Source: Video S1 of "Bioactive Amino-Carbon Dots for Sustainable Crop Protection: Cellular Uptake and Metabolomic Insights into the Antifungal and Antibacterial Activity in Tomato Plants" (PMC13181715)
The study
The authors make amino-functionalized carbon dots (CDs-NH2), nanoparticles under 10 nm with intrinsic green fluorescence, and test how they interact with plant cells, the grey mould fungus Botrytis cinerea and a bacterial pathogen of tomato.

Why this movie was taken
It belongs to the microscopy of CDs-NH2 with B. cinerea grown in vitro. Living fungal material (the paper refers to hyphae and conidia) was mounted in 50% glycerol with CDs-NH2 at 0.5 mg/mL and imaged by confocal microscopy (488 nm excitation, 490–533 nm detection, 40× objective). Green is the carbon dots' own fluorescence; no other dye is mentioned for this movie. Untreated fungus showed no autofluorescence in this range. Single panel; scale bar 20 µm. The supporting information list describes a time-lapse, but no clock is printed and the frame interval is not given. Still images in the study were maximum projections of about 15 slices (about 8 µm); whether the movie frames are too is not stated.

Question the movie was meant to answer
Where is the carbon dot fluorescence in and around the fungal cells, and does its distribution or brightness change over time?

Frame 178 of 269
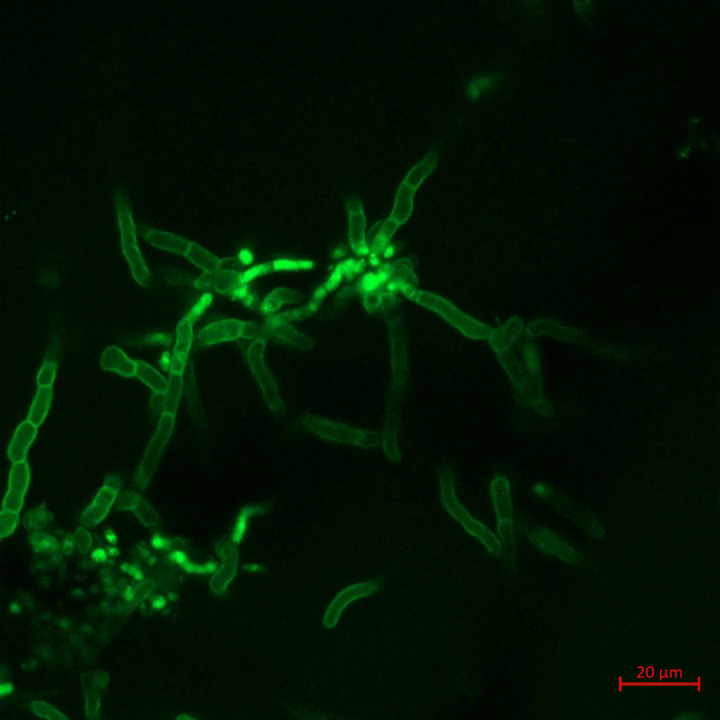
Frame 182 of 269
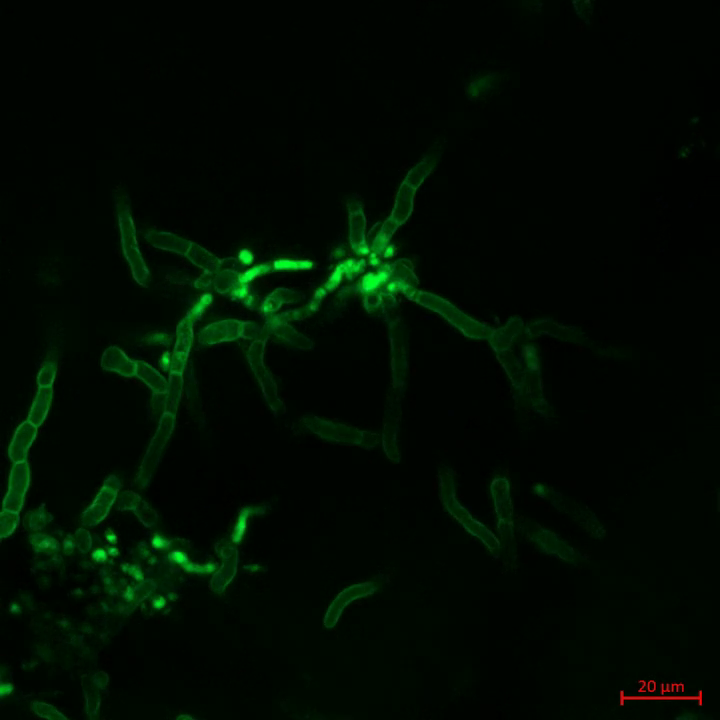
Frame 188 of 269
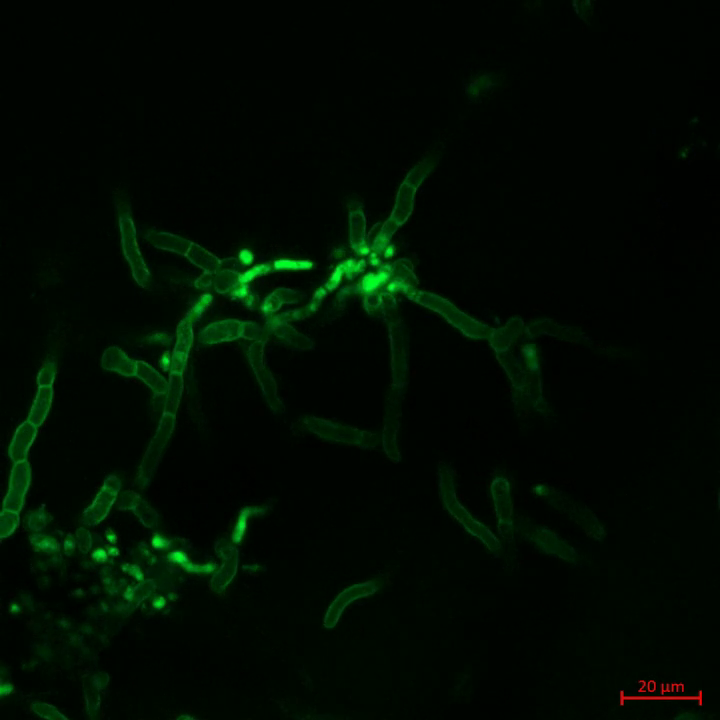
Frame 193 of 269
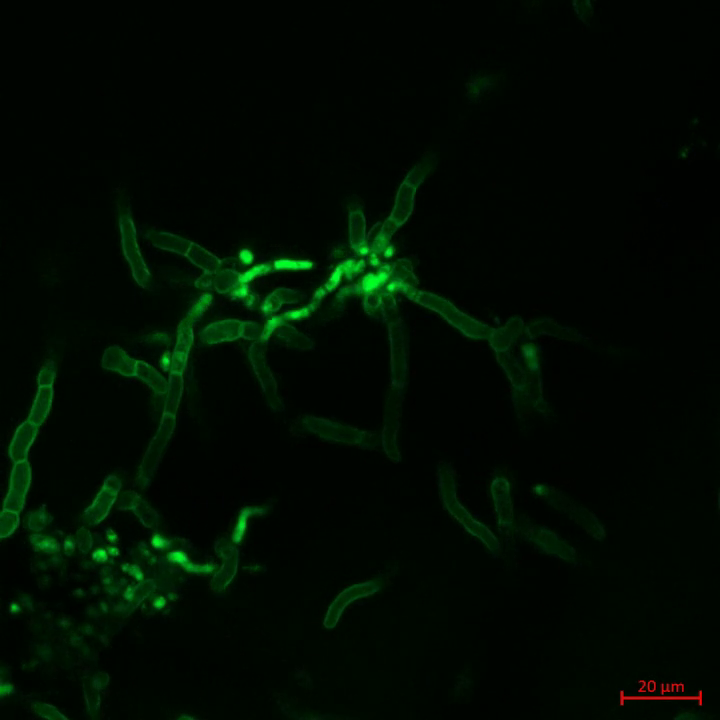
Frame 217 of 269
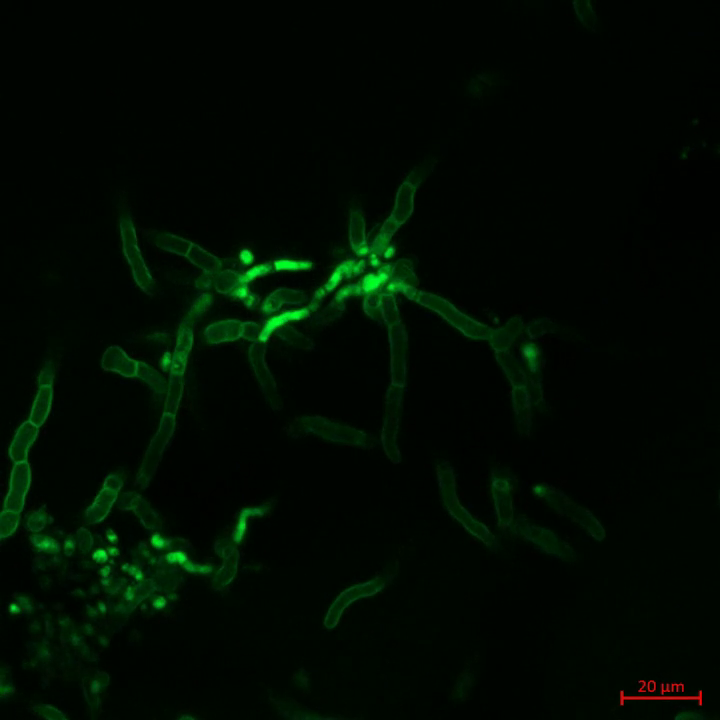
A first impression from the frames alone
One hyphal compartment switches abruptly from dim to filled with carbon dots and stops at a cross-wall. Seen: the compartment is dim and blotchy at frame 188, intense on the chain side by frame 193 with a weaker, gapped junction end, and almost even by about frames 204-209. It then stays bright, while the descending hypha beyond the cross-wall and the short neighbouring cells stay dim inside. Established: Ascomycete septal pores can be plugged after a neighbour ruptures. Inference: a single compartment's membrane probably failed, dots entered directionally and bound its contents, and a closed septum isolated it. This makes entry a switch in individual compartments rather than gradual uptake by the whole mycelium. A stable change in focus alone does not explain it, because the adjoining outlines barely change at the onset.

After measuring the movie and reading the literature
One fungal cell suddenly fills with nanoparticles
In a grey mould thread bathed in glowing carbon nanoparticles, one cell went from dim to brightly filled within about three recorded images (about three minutes if the stated timing applies) while the neighbours measured did not brighten, and one other cell in the same field did much the same cleanly at another time.

No test of cell viability or membrane integrity exists for this movie, so the cause of the event is untested. What follows is what the pixels allow.

Botrytis hyphae are chains of cells separated by cross-walls. Here carbon dots outline walls, while a minority of cells are filled. The reported event is one cell passing from blotchy and dim to filled.

The observation holds. The file contains 45 distinct images, nominally one a minute. The cell shows no rise through block 2. In one image change at frame 193 its chain side nearly triples and its cross-wall end more than doubles; the rest follows over two images. None of three measured neighbours rises, and the cell stays bright to the end.

Movement is the main threat. In block 1 filled hyphae come into view in similar relative steps, and the chain end of this cell shifts 3-5 px around the event. Against that, the jump is four times the largest outside change at frame 193, and the axis is unchanged along most of the chain side. I put real filling at about 80%.

Is it repeated? A step search gave 19 hits in blocks 2-3, of which 4 belong to this event. One other cell is clean, an oval cell at frame 157. A short hyphal cell at 175-187 fills from one side but crosses a gain jump; a second oval at 205-211 is weak. So the count is two good cells in one field, plus two doubtful ones. Nothing can be said about the mycelium as a whole.

Barrier failure with binding of dots to the contents is the best account (about 60%), because it explains speed, permanence and confinement. Vesicle release, known for PAF26, and movement remain open. A plugged pore is compatible but not shown; pores can be closed without injury.

The paper describes progress from wall to interior and favours endocytosis. In the passages read it does not describe the step, although Figure 3D points an arrow at this filled cell. By eye that 15 min panel resembles the movie's last block, while the 25 and 40 min panels resemble earlier blocks where the cell is dim. The movie's joins are continuous, so the panel times may be out of order; the authors' raw files would settle it.

Fast nanodot staining of dead fungal cells and staged peptide entry ending in death are known. What is left is a live view of one Botrytis cell filling with carbon dots: a modest new case of a known kind. Propidium iodide with timed z-stacks would decide it.

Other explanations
1. Focus, stack or lateral movement bringing a filled hypha into view: about 18%. For: strong depth drift through the movie; in block 1 filled hyphae enter in comparable steps, 42-56% of their range per image; ridge shift of 3-5 px at the chain end; a tilted hypha could mimic the uneven fill. Against: drift is slow in block 3, the jump is 4 times the largest outside change at 193, and the axis is unchanged over most of the chain side. Registration was not computed for the exact step 192>193.
2. Release from vesicles or vacuoles into the cytoplasm, as for PAF26: about 12%. For: blotchy, beaded signal beforehand. Against: cell signal rises about 2-4 fold in total, so pure redistribution is insufficient unless the stored dots were quenched.
3. Influx through the pore from the adjoining bright bead: about 6%. For: fill is earliest at that end and the bead falls 117>103. Against: that fall is small and compatible with continuing dimming.
4. Gradual endocytosis, the paper's account: about 3% for this step. Against: no rise over the 15 images of block 2.
5. Splice or display scaling: about 1%. Those jumps are whole-field and at other frames.

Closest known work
Nearest opened: PMC3549957: TMR-PAF26 in Neurospora and A. fumigatus moves from vacuoles to intense staining throughout the cell, with nuclear breakdown and death. Same: cationic fluorescent agent, late whole-cell staining. Differs: peptide, germlings, about 1 h, vacuolar stage shown; no septum-bounded fill described in the passages read.
PMC5700942 (opened): MtDef5 permeabilises hyphae and enters N. crassa from local sites. Differs: 30 min to 2 h.
PMC9688158 (opened): nanodots stain dead but not live yeast, plateau by 30 s. Differs: pre-killed yeast, no live transition.
PMC5519613 (opened): Woronin bodies plug septal pores in Aspergillus. Differs: no particles.
PMC9107473 (opened): coumarin-loaded PLGA particles in B. cinerea; snapshots.
Abstract only: PMC5656841, PMC11069582, PMC8809332, PMC9920602.
Left as new: the live, minute-scale fill of a single Botrytis hyphal cell by carbon dots; not the principle.

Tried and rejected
The step search in blocks 2-3 gave 19 hits: 4 are parts of the reported event; 1 the frame-157 oval; 1 the short cell; 2 the frame 205-211 oval; 2 one-image floaters at frame 133; 9 others not accepted, at least some with focus change (the frame-103 hypha brightens modestly as its lower part comes into view; most of the 9 were not individually inspected). Block 1 hits were rejected because focus is sweeping. The search threshold favours steps, so gradual filling was not counted and no fraction of all cells can be given.
Rejected: gain jump, floaters, and a whole-movie z-scan (supplement states time-lapse; local steps). Not done: registration at 192>193, neighbour traces for the other events, pixel match to Figure 3.

